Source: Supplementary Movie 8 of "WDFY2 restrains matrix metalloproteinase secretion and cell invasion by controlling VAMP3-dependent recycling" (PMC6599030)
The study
The authors work with cultured human cells, mainly hTERT-RPE1, and ask what WDFY2 does in the sorting and recycling of material taken up by endocytosis. They made WDFY2 knockout cells with CRISPR/Cas9 and compare them with wild-type cells.

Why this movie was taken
It is part of a test of whether endosomal tubules are affected when WDFY2 is missing. This file shows a WDFY2(-/-) cell; a companion movie shows wild-type cells. The marker (red) is mCherry-2xFYVE(WDFY2), a probe made of two copies of the lipid-binding FYVE domain of WDFY2. It binds the lipid PtdIns3P and labels endosomes and endosomal tubules, but does not replace the function of WDFY2. Single panel, live deconvolved widefield imaging, one frame per second; the printed clock runs from 0 to 29 s. Scale bar 1 µm.

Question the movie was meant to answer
In a cell without WDFY2, do endosomes form tubules, and if so, what are their length and lifetime?

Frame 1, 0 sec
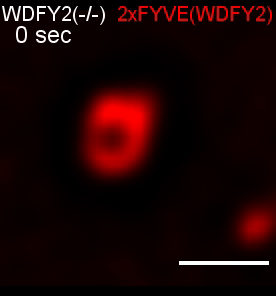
A PtdIns3P-positive endosome in a WDFY2-null cell sits at the centre, a vacuole about 0.8 by 1 µm whose limiting membrane carries enough of this lipid to recruit the 2xFYVE probe as a ring around an unlabelled lumen. It is probably an early endosome, though macropinosomes in the same cell type also acquire PtdIns3P and grow tubules marked by this probe (PMC8325962). In other work, the lipid is made on early endosomes mainly by the class III PI3-kinase VPS34, and FYVE proteins read it as a mark of identity. Cargo arriving by endocytosis is then sorted: receptors bound for degradation stay in the vacuole, while those to be recycled enter narrow tubules, shaped by sorting nexins, retromer and actin, which are pulled and cut into carriers. WDFY2 normally binds this same lipid; here the probe reports the membrane without restoring the protein, so the movie asks whether tubules still emerge, how far they reach and how long they last.

At this moment the endosome has no slender tubule. Its membrane is uneven, though: the probe is densest along one side, where the outline draws out into a blunt corner reaching about 0.25 µm past the ring. That could be a PtdIns3P-rich domain, a short tubule base, or a small endosome docked against it; blur at this scale cannot separate them. A smaller PtdIns3P-positive endosome lies nearly 2 µm away, too small to resolve a lumen.

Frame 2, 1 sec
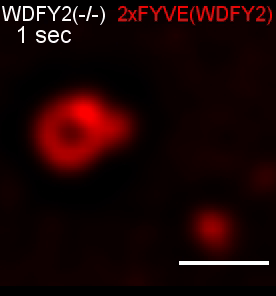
The WDFY2-null endosome turns its blunt corner into a better defined PtdIns3P-positive lobe. The lobe reaches about 0.3 µm beyond the ring, only slightly farther than the corner did a second ago, but it is narrower and sits about 40 degrees farther around the vacuole. This is probably an existing short tubule base that has turned into view or begun to be drawn out by a coat, actin or a motor, rather than a protrusion built from nothing in one second. Blur makes it look broad, so a small endosome docked on the vacuole, or one separating from it, would look similar; growth or detachment would help decide. The densest probe patch has shrunk to a compact spot on the vacuole beside the lobe and has turned only about 20 degrees, while the rest of the limiting membrane forms a more even, rounder ring. That fits membrane moving from the corner into the lobe, though a tilt of the endosome could also rearrange the signal.

The vacuole and its small neighbour both shifted nearly half a micrometre in the same direction, keeping their spacing. That suggests shared movement of the cytoplasm, cell or stage rather than separate motor-driven runs.

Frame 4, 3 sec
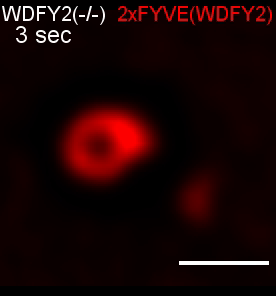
The WDFY2-null endosome briefly sharpens its protrusion and then draws it in. At 2 sec the lobe tapered into a short cone reaching about 0.3 µm past the ring, continuous with the limiting membrane. By 3 sec it has shortened into a blunt cap where the probe is denser than elsewhere on the vacuole. No labelled carrier is seen leaving, so retraction fits better than scission: probably the pulling force or coat that held the membrane out failed, and PtdIns3P-rich membrane piled up at the base. A tubule swinging into the optical axis would also look short and bright. The continuity favours a tubule start over a docked endosome, without excluding a small endosome fusing in.

The neighbouring endosome no longer keeps its spacing: the gap between centres falls from about 1.9 to 1.2 µm as both move toward each other, so shared drift cannot explain this interval. Its dimmer, elongated signal may mean it is also leaving focus.

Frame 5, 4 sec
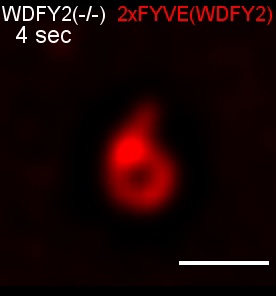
The WDFY2-null endosome now extends its clearest tubule so far: a narrow, tapered process continuous with the limiting membrane, reaching roughly 0.4 µm past the vacuole and appearing within one second. Its base adjoins a compact PtdIns3P-probe-dense patch, while the shaft is dimmer, as expected if a tube thinner than the resolution limit holds little membrane. So tubulation can start without WDFY2, probably with a motor or actin drawing membrane from this domain.

The dense patch sits about a quarter-turn around the vacuole from where it was at 3 sec, and the whole endosome has moved about half a micrometre. A rolling vacuole carrying one persistent tubule site would explain both, but so would a second site opening. If it rolled, the apparent retraction at 3 sec may have been this tubule tilted along the optical axis.

The neighbouring endosome is no longer visible. It probably left focus; no contact or fusion was seen.

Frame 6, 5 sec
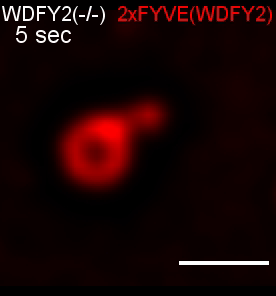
The WDFY2-null endosome keeps its tubule, which now ends in a bulb joined to the vacuole by a dimmer neck. Membrane has probably gathered at the tip, as when a carrier starts to form, although a tip curling along the optical axis or a small endosome docked there would look alike. The neck still carries PtdIns3P probe, so scission is not shown; blur could also hide a very narrow gap.

The vacuole moves over half a micrometre while the tip stays almost in place, and the tubule still reaches about 0.4-0.5 µm past the ring. The tip is therefore probably held by a motor on a microtubule or by actin, with the vacuole pivoting around it. The probe-dense patch and the tubule both swing around the vacuole by roughly 50 degrees in the same direction, which strengthens the idea of a rolling vacuole with one persistent tubule site over a newly opened second site.

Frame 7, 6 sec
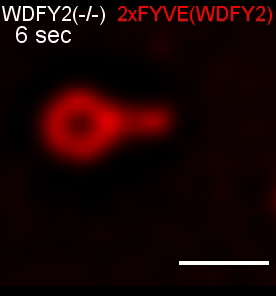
The WDFY2-null endosome lengthens its tubule instead of cutting it. The tubule now reaches about 0.6 µm past the ring, up from roughly 0.5, and has persisted in three successive frames. The vacuole travels nearly 0.4 µm while the tip shifts only about 0.1 µm, so much of the extension probably comes from the vacuole moving away from a tip held by a motor or actin. The tubule, its base and the vacuole now lie in line, as expected for a membrane tether under tension.

The terminal bulb has become an elongated, dimmer swelling, and the neck carries more even PtdIns3P probe. Membrane has probably spread along the shaft, although the tubule may simply lie flatter in focus. Either way, this weakens the imminent-carrier and docked-endosome readings of the bulb. The dense patch swings about 50 degrees around the vacuole and the tubule about 30, bringing the patch to the tubule base; it also dims, perhaps by feeding membrane outward.

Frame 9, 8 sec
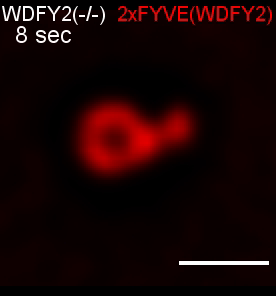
The WDFY2-null endosome first holds its tubule extended, then shortens and bends it without cutting it. At 7 sec the tubule is a nearly uniform tube reaching about 0.6 µm past the ring, with PtdIns3P probe spread along it. By 8 sec the reach falls to roughly 0.45 µm, and the tubule leaves the probe-dense patch at an angle, ending in a bulb behind a dimmer neck.

The vacuole moves about 0.4 µm during that last second, largely toward the tip, which advances only about 0.15 µm. The tubule lengthened when the vacuole moved away, so this reversal supports a partly anchored tether going slack, its membrane gathering at the tip. Constriction for carrier release would also give a bulb and neck, but the neck stays labelled, and the bulb seen at 5 sec spread out again rather than detaching.

The dense patch stays at the tubule base, supporting one persistent site. This tubule has now lasted at least 4 s without WDFY2.

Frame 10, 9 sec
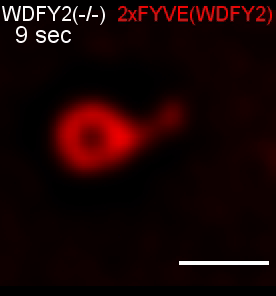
The WDFY2-null endosome stretches its tubule again as the vacuole backs away about 0.25 µm. The distal swelling shifts only about 0.15 µm, mostly sideways, so the reach grows from roughly 0.45 to 0.65 µm, at or slightly above the earlier maximum. Shortening when the vacuole approached and lengthening now that it retreats again fits a tether partly anchored at its tip, probably by a motor or actin. The vacuole also draws out into a teardrop toward the tubule, as membrane under tension would.

The swelling loses about half its PtdIns3P probe signal and the neck dims, while the ring and its dense base patch stay bright, so bleaching is unlikely. Membrane may have thinned or drained toward the base, but tilt out of focus, local PtdIns3P loss or an unseen carrier leaving could also dim it. Faint signal still bridges the neck, so scission is not shown. The tubule has now lasted at least 5 s.

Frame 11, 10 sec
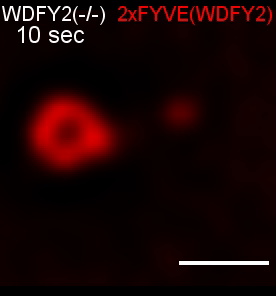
The WDFY2-null endosome has probably just cut its tubule and released a PtdIns3P-positive carrier. The distal swelling is now a separate, rounder punctum about 0.5 µm from the bright edge of the vacuole. A dim stub tapers about 0.3 µm from the vacuole's corner into this space, and beyond it a gap of about 0.25 µm carries almost no label, so the break probably lies nearer the carrier, leaving part of the neck on the vacuole. The probe signal lost from the vacuole and tubule roughly equals that of the new punctum, as a carrier split from this membrane should give. The vacuole keeps retreating by nearly 0.3 µm while the punctum moves only about 0.1 µm the other way, so tension may have helped break the thinned neck. In other work, the dynamin inhibitor dynasore blocked fission of recycling tubules from early endosomes, while microtubule depolymerisation did not (PMC3091875), and on late endosomes confined actin at the bud neck marks where fission occurs (PMC9274145).

A thread too thin, too poor in PtdIns3P or too far out of focus to detect could still join them; independent movement would settle it. The vacuole keeps its probe-dense patch as a blunt corner at the stub's root. If this is scission, the tubule lasted about 5-7 s and reached about 0.65 µm while visibly connected, so WDFY2 is not strictly required for either step here.

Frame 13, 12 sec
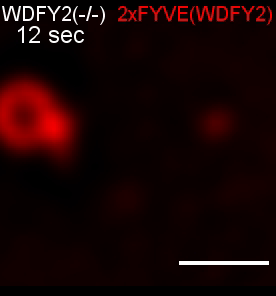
The WDFY2-null endosome and its presumed carrier now move independently, which strongly supports scission at about 10 sec. At 11 sec the punctum shifts nearly 0.2 µm while the vacuole stays almost still; by 12 sec each has moved about 0.5 µm in roughly opposite directions, widening their centre-to-centre distance from about 1.25 to 2.15 µm with no labelled link. A motor probably carries the punctum, although a different vesicle entering focus between frames cannot be excluded.

The vacuole meanwhile puts out a second tubule from the same PtdIns3P-rich patch. It extends the dim stub left at 10 sec, from about 0.3 to about 0.45 µm past the ring at 11 sec, and points away from the punctum. By 12 sec it reaches only about 0.3 µm and has swung some 40 degrees around the vacuole, while its base patch has turned only about 10 degrees, so the tubule bends at its base, perhaps because it trails the moving vacuole. Growth from the stump suggests that this domain stays competent for repeated tubulation without WDFY2.

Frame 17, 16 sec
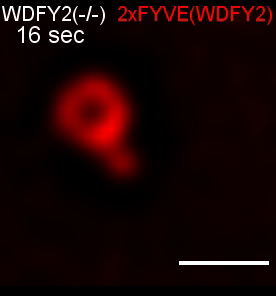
The WDFY2-null endosome loses its second tubule and soon extends another from the same side. At 13 sec the process is gone, and a faint PtdIns3P-positive punctum lies near its former tip, across an unlabelled gap from the vacuole's blunt corner. This may be a second scission about 2 s after the tubule appeared. The evidence is weak, though: a similarly faint, unrelated punctum is also in view at 12-13 sec, so a passing vesicle would look the same, and by 14 sec the punctum is no longer separate while the vacuole carries two short points, so re-fusion, an undetected link or loss of focus also remain possible.

One point probably grows into the bent tubule at 15 sec, which reaches about 0.5 µm. The vacuole then moves about 0.75 µm, and by 16 sec the tubule has swung some 40 degrees, reaching about 0.4 µm with a labelled neck and bulb. The tip also moves about 0.5 µm, so any anchor is weak or mobile. The dense patch, spread out at 15 sec, is compact again at the tubule base, supporting a reusable tubulation domain.

The presumed first carrier drifts back and fades from view while the vacuole stays bright, probably leaving focus or losing PtdIns3P.

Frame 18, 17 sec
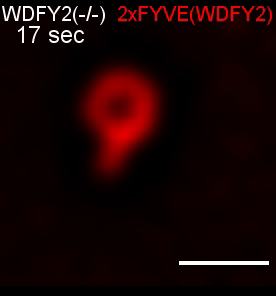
The WDFY2-null endosome keeps its newest tubule and swings it around rather than cutting it. The bulb and dimmer neck of 16 sec have become a continuous, tapering tube, brightest where it meets the PtdIns3P-rich patch. Membrane has probably redistributed along the shaft, or the neck has come into better focus. As at 6-7 sec, a bulb and neck did not commit the tubule to scission. Its reach stays near 0.45 µm, and it has lasted at least 2 s.

The vacuole moves about 0.3 µm while the distal tubule shifts about 0.2 µm roughly the opposite way, so the endosome pivots around a point near the neck, not around a fixed tip. Separate forces on vacuole and tubule, or a hold near the base by actin or a microtubule, could do this. The tubule swings about 45 degrees and the patch about 25 in the same direction, which fits rolling plus bending at the base, with the tubule still rooted in the same domain.

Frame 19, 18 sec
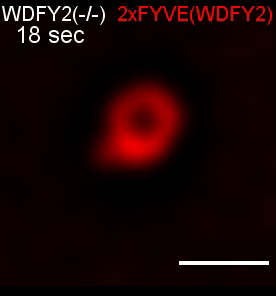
The WDFY2-null endosome shortens its current tubule without visibly cutting it. The slender process of 17 sec is now a dim, broad-based cone reaching about 0.3 µm past the ring, down from roughly 0.4 µm, while the PtdIns3P-rich patch at its root becomes slightly brighter and wider. Membrane has probably flowed back into this domain, as suggested at 3 sec, although a tubule tilting out of focus would also look short and dim. No separate labelled carrier appears, so retraction is favoured over scission. If the tubule at 15 sec is the same one, it has lasted at least 3 s.

The vacuole moves about 0.3 µm, mostly across the tubule's axis, while the tip shifts about 0.2 µm in nearly the opposite direction. The tubule and the patch both swing about 35 degrees in the same direction, so the endosome pivots near the tubule base as one body. That supports rolling with the tubule rooted in one persistent domain, and here needs no extra bending at the base and no fixed tip.

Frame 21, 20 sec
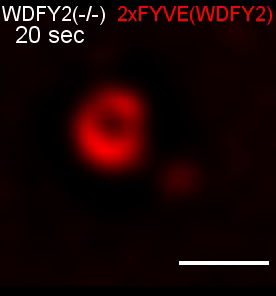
The WDFY2-null endosome pulls out its longest tubule yet and loses it within the next second. At 19 sec the short cone had become a dim PtdIns3P-positive shaft ending in a bulb, reaching about 0.8 µm past the ring. The vacuole shifted only about 0.1 µm while the tip advanced about 0.5 µm, so this time a motor or actin probably pulled the tip itself. The retraction noted at 18 sec was therefore at most a pause, or the tubule tilting out of focus.

By 20 sec no tubule is visible, and its fate is open. The vacuole has moved about 0.4 µm toward the former tip, and its probe-dense patch has spread into a crescent on its lower flank, partly toward that side, which suits a tensed tubule reeling the vacuole in and merging back. The vacuole has not gained the probe signal that merging should return, however. Its signal varies by nearly as much between other frames, so this only weakens retraction; scission with loss of the carrier from focus fits at least as well.

A faint, separate punctum lies on the opposite side. It carries about as much signal as the bulb did, but would have had to travel about 1.4 µm past the vacuole in one second, so another vesicle entering focus is likelier.

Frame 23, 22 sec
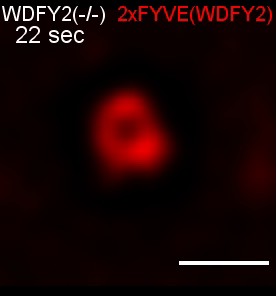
The WDFY2-null endosome spends these two seconds without an extended tubule while it regathers its PtdIns3P-rich domain. The crescent of dense probe at 20 sec condenses by 21 sec into a compact patch, now a blunt corner of the vacuole. The patch turns about 60 degrees around the vacuole over the interval in one direction, as expected if the vacuole is still rolling. After earlier losses a tubule regrew from this patch, so the corner is probably a stump or a new base, though a short tubule pointing along the optical axis would look similar.

Two faint protrusions appear away from the patch. A dim cone nearly opposite it at 21 sec is gone a second later; faint spots lie just off the same side of the vacuole at 20 and 22 sec, so this is more likely an out-of-focus vesicle passing close by than a tubule. A stubby shoulder roughly 65 degrees from the patch at 22 sec could be a tubule start at a second site, or another vesicle.

The separate punctum moves away, about 0.2 and then probably 0.7 µm, dimming and spreading by 22 sec. In the first step it moves opposite to the vacuole, which supports an independent vesicle; in the second, the vacuole moves about 0.3 µm the same way, so part of that step may be shared drift.

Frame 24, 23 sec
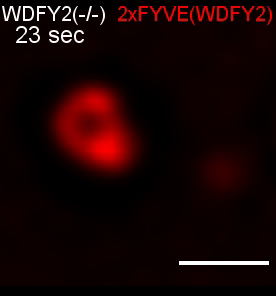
The WDFY2-null endosome gathers more membrane into its PtdIns3P-rich domain but has not yet pulled out a slender tubule. The blunt corner grows into a broad, bright lobe reaching roughly 0.25-0.3 µm past the ring, slightly further than a second ago, and the adjoining side of the vacuole flattens or turns slightly concave, as it would if membrane were being drawn toward a tubule base. A short tubule tilted along the optical axis or a docked small endosome would look similar. The patch turns only about 10 degrees, so rolling has slowed.

The stubby shoulder of 22 sec has gone with no carrier seen, so it was a failed start or an out-of-focus vesicle, and this weakens the case for a second tubulation site.

The vacuole and the faint distant punctum both shift about 0.4 µm in the same direction, keeping their spacing. This step is therefore probably shared movement of cytoplasm, cell or stage, not a motor run.

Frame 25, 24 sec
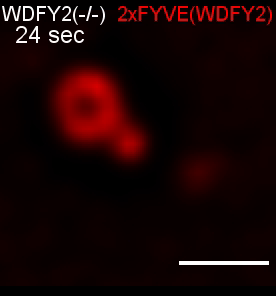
The WDFY2-null endosome turns its broad lobe into a distinct tubule bud: a PtdIns3P-positive bulb reaching about 0.4 µm past the ring, joined to the vacuole by a narrower, dimmer neck. The vacuole moves about 0.2 µm away while the bright membrane shifts about 0.25 µm outward, mostly sideways to that motion, so probably a motor or actin pulls on the bulb as the vacuole retreats.

The dense patch has left the tubule base and the ring is now more even and rounder. This fits the domain's membrane moving into the bulb, whereas during most earlier tubules the patch stayed at the root. A small docked endosome sliding off the vacuole would look similar. The neck remains labelled, so scission is not shown, and earlier bulbs with necks often spread out again.

The faint distant punctum moves about 0.25 µm in a different direction from the vacuole, so the shared drift of the last second does not explain this step.

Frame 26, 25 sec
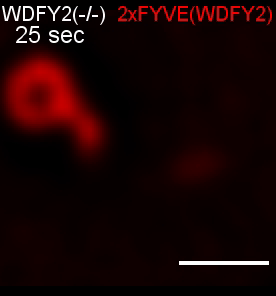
The WDFY2-null endosome keeps its tubule and carries it along: the vacuole moves about 0.55 µm and the distal bulb follows by nearly 0.5 µm in almost the same direction. The faint distant punctum moves less than 0.1 µm, so this is not shared drift; a motor probably hauls the vacuole with the tubule trailing, and the tip is not firmly anchored this time.

The compact bulb has stretched into a dimmer, slightly bent shaft reaching roughly 0.5 µm past the ring, and the neck now carries more PtdIns3P probe. Membrane has probably spread along the tube, so again a bulb and neck did not lead straight to scission, and the continuity weakens the docked-endosome reading.

A dense patch is back at the tubule root. The tubule's angle to the vacuole hardly changed, so local regathering of PtdIns3P-rich membrane, or a focus change, explains this better than rolling. The domain's apparent emptying into the bulb at 24 sec was therefore brief at most.

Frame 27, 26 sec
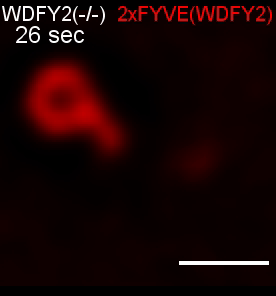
The WDFY2-null endosome keeps its tubule connected and moves with it as a unit. The vacuole travels about 0.25 µm and the tubule by nearly the same amount in the same direction, while the faint distant punctum shifts less than 0.1 µm, so shared drift is again unlikely. The tubule, which trailed in the last step, now lies on the leading side. It keeps its reach of roughly 0.5 µm rather than going slack as it did at 8 sec, so its tip is probably moving freely or pulled along with the vacuole, not anchored.

The shaft loses most of its bend, its distal swelling dims, and the neck blends smoothly into the PtdIns3P-rich patch at its root. Membrane has probably evened out along the tube, although a slight focus change could contribute. Nothing here suggests constriction or scission, and this tubule has now lasted at least 2 s.

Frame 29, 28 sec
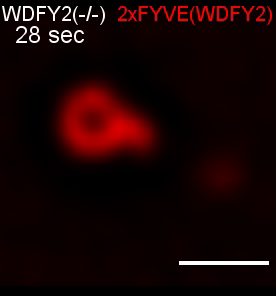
The WDFY2-null endosome keeps its tubule but draws it in while rocking back and forth. By 27 sec the tubule swings about 45 degrees around the vacuole and its PtdIns3P-rich patch about 35 in the same direction, while the vacuole centre moves less than 0.2 µm. By 28 sec both swing back by roughly 25 degrees. The tubule and its root domain therefore turn largely together, which supports one site on a rotating vacuole, but the reversal shows that rotation is not steady rolling in one direction. Opposing motors or a shifting actin hold could rock it this way.

The reach falls from about 0.5 to 0.35 µm as the slender shaft becomes a short, blunt lobe rich in probe. Membrane is probably flowing back toward the base, although tilt along the optical axis would look similar. No separate carrier appears, so scission is not shown, and the tubule has now lasted at least 4 s.

In the last second, the vacuole and distant punctum shift 0.3-0.35 µm together, so this step is probably shared drift.

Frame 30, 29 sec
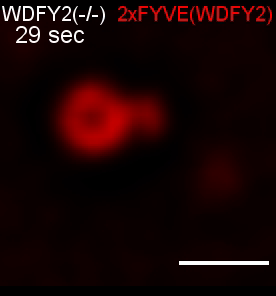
The WDFY2-null endosome re-extends its tubule rather than finishing the retraction suggested at 28 sec. The blunt lobe becomes a dimmer bulb on a faintly narrowed neck, reaching about 0.45 µm past the ring. The vacuole and distant punctum barely move, while the bulb shifts about 0.2 µm and swings roughly 20 degrees, so a motor or actin probably pulls the distal membrane itself. The PtdIns3P-rich patch stays at the root and hardly turns, which suggests bending at the base rather than rotation of the vacuole. The bulb's lower signal may mean membrane thinning or tilt out of focus; the neck remains labelled, so scission is not shown.

The movie ends with this tubule at least 5 s old. Without WDFY2, this endosome repeatedly formed tubules, mostly 0.3-0.8 µm long and lasting about 2-7 s, with one probable scission. Whether they are shorter or briefer than normal needs the wild-type comparison.

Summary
In a WDFY2-null cell, an endosome, probably an early one, repeatedly forms narrow tubules of the kind that, in other work, carry recycling receptors away. The 2xFYVE probe marks PtdIns3P on vacuole and tubules but does not report cargo or restore WDFY2. At 0 sec the vacuole has a probe-dense side with a blunt corner and no slender tubule. A short protrusion comes and goes at 1-3 sec. At 4-9 sec a tubule extends, shortens and re-extends, often as the vacuole moves toward or away from its tip, like a partly anchored tether. By 10 sec a punctum has separated, leaving a stub; it holds about the signal that the vacuole and tubule lost and then moves independently, so scission is probable. Further tubules form at 11-12 sec, from the stub, and at 15-19 sec, the latter reaching about 0.8 µm before disappearing by 20 sec, through retraction or an unseen release. Probe-rich membrane regathers at 21-23 sec, and a last tubule persists from 24 sec to the end. Most tubules root at or near the dense patch, probably one reusable domain on a turning vacuole.

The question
This movie answers partly. Endosomes without WDFY2 can form tubules: 6 sec shows a clear tube continuous with the vacuole, and 16 and 29 sec show shorter bulb-and-neck tubules. Visible reach was mostly 0.3-0.7 µm, with a maximum of about 0.8 µm at 19 sec. Visible lifetimes were about 1-6 s; the last, at least 5 s, is cut off by the movie's end. Both values are approximate, because one-second sampling, blur and tilt can shorten tubules or hide links and thin ends. In the companion wild-type movie, the main endosome shows a tubule in every frame from 0 to 16 sec, reaching about 0.4-0.95 µm, so the general form is alike and this one tubule stays visible longer. That vacuole is also wider, about 1.2 against 0.8 µm, and one endosome per genotype gives no distribution, so the pair cannot show whether loss of WDFY2 changes length or lifetime.

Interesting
First, tubules repeatedly arise beside a probe-dense patch (6, 16 and 29 sec). A lasting PtdIns3P-rich sorting domain could seed them, though folded membrane or an unresolved tubule base would also look bright. On macropinosomes in the same cell type, tubules emerge from subdomains holding F-actin and retromer (PMC8325962). Confidence is moderate. Co-imaging a general membrane marker, retromer and actin, then acutely inhibiting VPS34, would test it.

Second, tubule length often follows vacuole movement at 5-9 sec, and probable scission comes as the vacuole retreats, so tension may help cut the neck. In one study, tubule fission from early endosomes continued after microtubules were depolymerised (PMC3091875), so motor pulling may not be essential. Confidence is moderate for tethering and low for tension causing the cut. Imaging microtubules and actin in fast 3D, with acute dynein, kinesin or Arp2/3 inhibition, would test it.

Third, bulbs with dim necks often spread out again (5-6 and 24-25 sec), and the wild-type endosome keeps a bulb-tipped tubule for several seconds without cutting it, so this shape may be a reversible stage rather than commitment to scission. Confidence is low to moderate, since tilt mimics it. Super-resolution imaging with labelled dynamin and recycling cargo would test it.

